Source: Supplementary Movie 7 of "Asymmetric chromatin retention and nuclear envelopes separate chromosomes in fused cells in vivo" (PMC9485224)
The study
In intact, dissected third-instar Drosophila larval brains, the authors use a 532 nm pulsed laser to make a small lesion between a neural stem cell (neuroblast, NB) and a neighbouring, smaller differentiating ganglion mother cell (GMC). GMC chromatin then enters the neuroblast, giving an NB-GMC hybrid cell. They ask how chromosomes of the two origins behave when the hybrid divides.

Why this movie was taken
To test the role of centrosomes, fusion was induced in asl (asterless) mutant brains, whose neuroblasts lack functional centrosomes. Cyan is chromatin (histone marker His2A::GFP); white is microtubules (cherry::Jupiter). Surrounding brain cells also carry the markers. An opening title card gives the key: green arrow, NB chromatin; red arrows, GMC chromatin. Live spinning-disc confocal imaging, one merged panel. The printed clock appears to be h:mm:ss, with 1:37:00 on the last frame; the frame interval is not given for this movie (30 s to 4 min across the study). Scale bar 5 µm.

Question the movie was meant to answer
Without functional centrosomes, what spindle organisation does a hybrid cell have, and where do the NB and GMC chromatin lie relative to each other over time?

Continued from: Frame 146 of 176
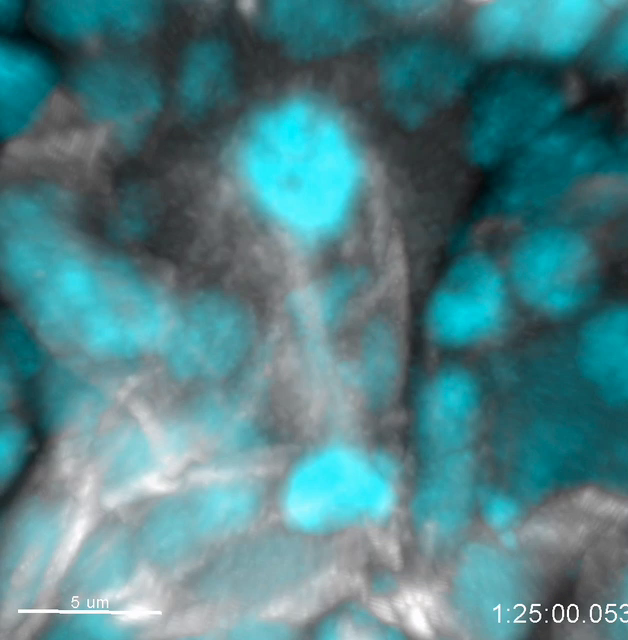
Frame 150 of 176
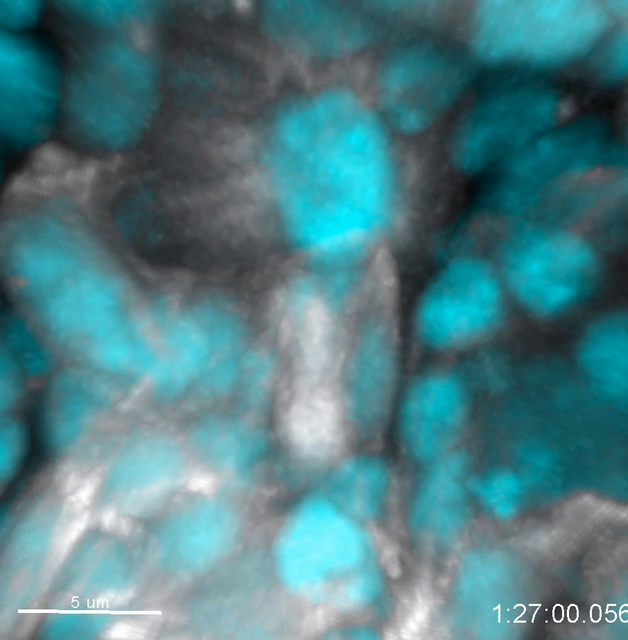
The hybrid is moving into telophase: its two chromatin sets start to rebuild nuclei while the midzone microtubules consolidate between them. Over two minutes their centres go from about 11 to 13 µm apart, so elongation is slowing. The upper set enlarges to nearly 6 µm long and its histone signal becomes dimmer and more even, mostly in the second minute, probably as chromatin decondenses and an envelope reforms. The lower set rounds up but stays smaller and brighter. This difference fits unequal daughters, with more cytoplasm around the larger nucleus, although focus could contribute.

Cherry::Jupiter strengthens into a band about 6 µm long and 2 µm wide, now set back from both nuclei. This probably reflects bundling of overlapping central-spindle microtubules as their nuclear-side ends disassemble. The band shows no continuous histone strand, which weakens the bridge idea. Faint microtubule streaks also appear beside the upper nucleus, without an aster. The band has not pinched into a midbody, so cytokinesis remains unproven, and neither nucleus shows a boundary between genomes.

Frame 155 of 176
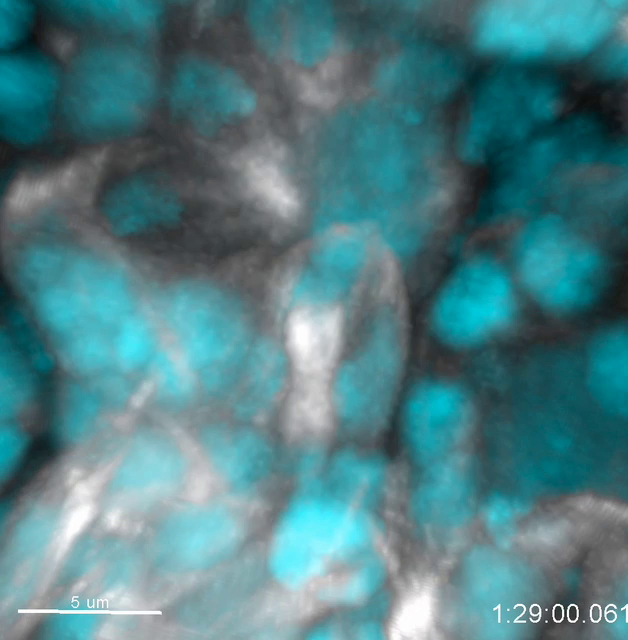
The hybrid has stopped elongating and its upper daughter nucleus returns toward interphase: the centres stay about 13 µm apart while this nucleus's His2A::GFP becomes much dimmer and diffuse, mostly in the first minute. Chromatin decondensation in a swelling nucleus fits, though a focus shift may contribute. The lower nucleus remains small, bright and lobed, consistent with unequal daughters.

Cherry::Jupiter beside the upper nucleus gathers from faint streaks into a focus about 2 µm long with a fan of microtubules. My "without an aster" no longer holds: this could be residual centrosome activity or a centrosome-independent interphase array.

The central-spindle band shortens from about 6 to 5 µm and narrows slightly at its middle, perhaps under furrow pressure, but no midbody is evident. A microtubule-rich arch now separates the upper nucleus from a small histone-positive body capping the band. That body is probably a neighbouring nucleus, but lagging chromatin or a separate small nucleus isn't excluded; its genome cannot be assigned.

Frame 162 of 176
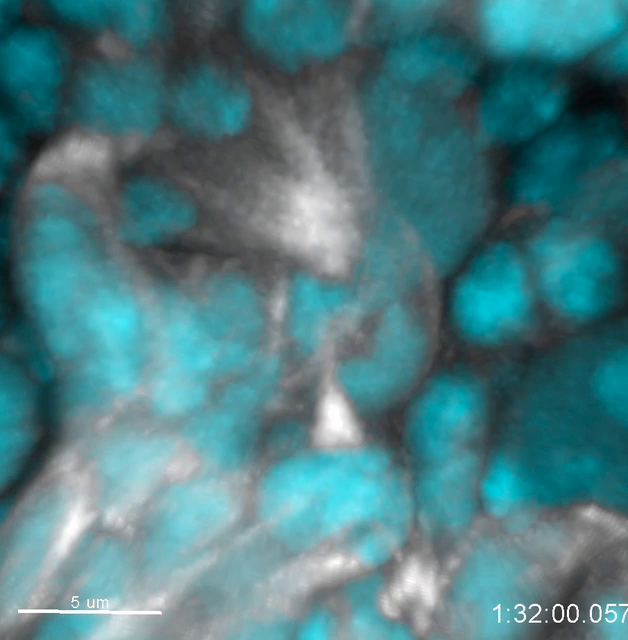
The hybrid is now most likely completing furrowing, since its central spindle is being squeezed in two. At 1:30:00 cherry::Jupiter forms a dumbbell with a narrow waist. By 1:31:00 the upper lobe thins while the lower one stays bright, and at 1:32:00 only a cone about 2 µm long sits on the lower nucleus, its tip pointing to a faint thread. This fits actomyosin constriction compacting overlapping microtubules toward a midbody as the neuroblast-side bundles disassemble. A focus change may exaggerate that asymmetry, and membrane closure and abscission are not shown.

The lower nucleus widens to about 5 µm and becomes less intensely bright, so it too is probably decondensing. The upper nucleus stays larger and diffuse, and no boundary between genomes is visible in either.

Beside the upper nucleus, the microtubule focus grows into a broad fan. Its base faces the division site, whereas wild-type neuroblasts keep their interphase aster apically; this favours an acentrosomal interphase array, although residual centrosome activity remains possible.

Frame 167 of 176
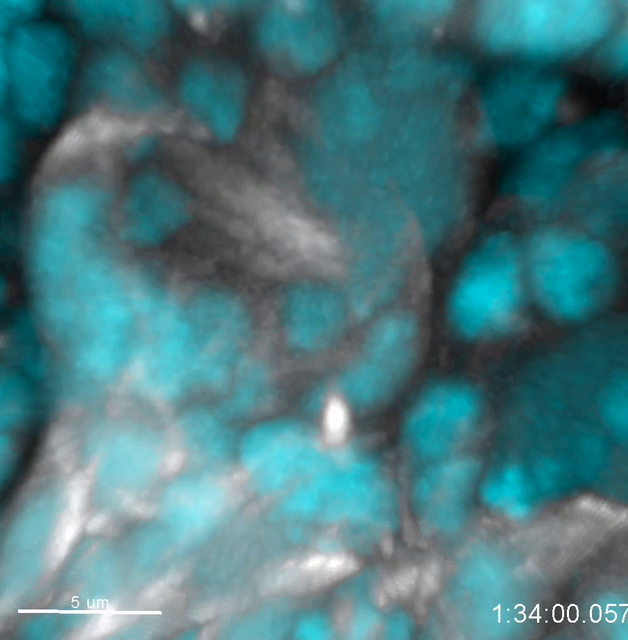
The hybrid now appears to have compacted its central spindle into a midbody, the strongest evidence so far that its acentrosomal spindle has supported furrowing nearly to completion. Over two minutes the cone of cherry::Jupiter loses its broad base and faint thread, mostly by 1:33:00, and becomes a very bright oval about 1 by 2 µm against the lower nucleus. This fits constriction packing the last antiparallel microtubules together while those outside the overlap disassemble. Membrane closure and abscission remain unshown.

The upper nucleus broadens from about 4.5 to 6 µm while staying diffuse, consistent with continued swelling by nuclear import, though a focus shift may contribute. Beside it, the microtubule fan narrows and fades, so the focus is not a stable aster in this plane. The lower nucleus remains smaller, brighter and irregular.

The small histone-positive body beyond the midbody now looks like a round nucleus about 2 µm across. A neighbour remains likeliest, but a micronucleus isn't excluded. Neither daughter nucleus reveals a boundary between genomes.

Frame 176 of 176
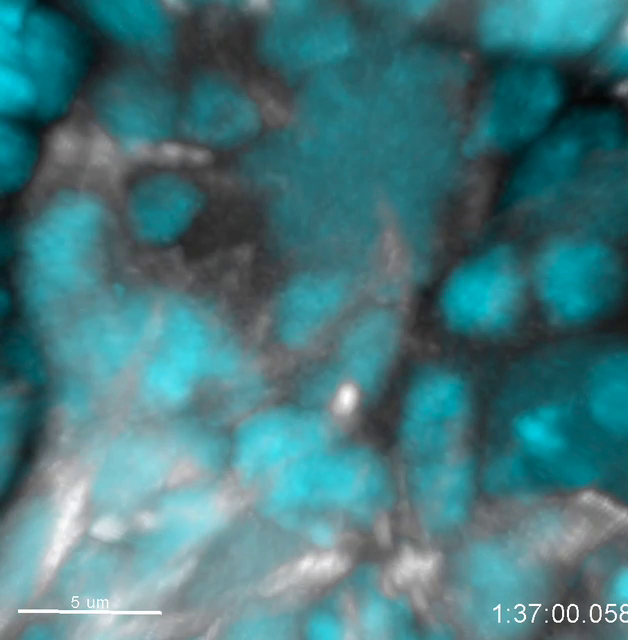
The hybrid's daughters settle further toward interphase, with the midbody persisting between them. From 1:34 to 1:37 the oval of cherry::Jupiter shrinks from about 2 to just over 1 µm long and dims, probably as its remaining microtubules compact or disassemble; abscission is not demonstrated. The upper nucleus stays diffuse and broadens to about 7 µm, near the original neuroblast nucleus's width, while the lower remains smaller, brighter and lumpy, fitting unequal daughters. The microtubule fan fades mostly by 1:35 and is gone by 1:37, so it was transient or left this plane, giving little support to a stable centrosomal aster.

The small body beyond the midbody enlarges and turns angular, with a microtubule-lined border beside it, favouring a neighbouring nucleus over a micronucleus.

Overall, this asl hybrid segregated its combined chromatin on what looks like one shared bipolar spindle and entered anaphase about 13 minutes after the neuroblast envelope probably became permeable. The genomes began apart, but their gap largely closed before anaphase; whether they stayed separate afterward cannot be resolved here.

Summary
The hybrid began with separately packaged genomes: a large, faint neuroblast nucleus beside compact GMC chromatin (1:03). From 1:05 to 1:09 these condensed nearly in parallel, consistent with shared mitotic kinases. The neuroblast nucleus stopped excluding cherry::Jupiter at 1:08–1:09, so its envelope had probably become permeable. Microtubules then gathered against the neuroblast chromosomes on their GMC-facing side, without a visible aster, and by 1:14 formed a two-ended array between the genomes. This fits chromatin-driven nucleation with motors focusing the poles. The array stayed about 8 to 9 µm long while both genomes moved to one equator (1:16–1:19), leaving a half-spindle on each side. Anaphase probably began at 1:21–1:22, and by 1:23 two chromatin sets were distinct. They moved about 13 µm apart by 1:27 as a central spindle formed and the cell narrowed around it. From 1:30 to 1:34 this spindle narrowed and compacted into a likely midbody, which persisted to 1:37, when the daughter nuclei were unequal: one large and diffuse, one smaller and brighter. Fusion, membrane closure and abscission were not seen.

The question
The movie answers partly. The spindle organisation is fairly clear: what looks like one shared bipolar spindle without visible asters, one end less focused than the other (frames 110–131), capable of segregating chromatin (138–146). Two closely apposed spindles are not excluded: in bovine zygotes, adjacent dual spindles look fused by metaphase [PMC8563290]. The genomes start apart (53–107), then flank the array with roughly 1.5–2.5 µm of microtubules between their main sets at 1:16 (124). The gap largely closes by 1:19 (131), although at 1:21 a seam under 1 µm wide remained beside the GMC clump. So initial and prometaphase separation apparently does not need visible asters. Limited mixing at the equator cannot be excluded, and separation after anaphase cannot be judged, because both genomes carry the same histone marker. This is one cell without a centrosome marker.

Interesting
1. The array first grew as a dense band along one side of the neuroblast chromosomes, between the genomes. An unfused asl neuroblast from the same study also builds an off-centre band beside its chromosomes, so this lopsidedness probably reflects acentrosomal assembly rather than the GMC chromatin. Once there, the band could still act as a passive spacer. The sequence is fairly certain, the spacer role speculative. Test with three-dimensional EB1 imaging and augmin depletion in hybrids.

2. Anaphase began about 13 minutes after the neuroblast envelope probably became permeable, against about 8 minutes, judged the same way, in single unfused asl and wild-type neuroblasts of the study. Slower capture of the extra chromosomes, keeping the checkpoint active, could explain this. Confidence is moderate for the timing here, low for the cause. Test with more cells and with mad2 loss.

3. The lower GMC mass stayed smooth until about 1:08, then became angular and lobed by 1:12, later than the others. Shared cytoplasm may have driven a nucleus at a different cell-cycle stage into mitosis. Confidence is moderate for the delay, low for its cause, given possible laser damage or focus changes. Test with a FUCCI reporter before fusion and a cyclin B reporter afterward.

4. A microtubule focus beside the larger daughter nucleus appeared by 1:29, widened by 1:32 into a fan with its base toward the division site, and was gone from this plane by 1:37. The unfused asl neuroblast makes a similar transient array in its large daughter, which favours an acentrosomal origin over residual centrosome activity. Confidence in its presence is moderate, in its origin low to moderate. Test with centriole and γ-tubulin markers.

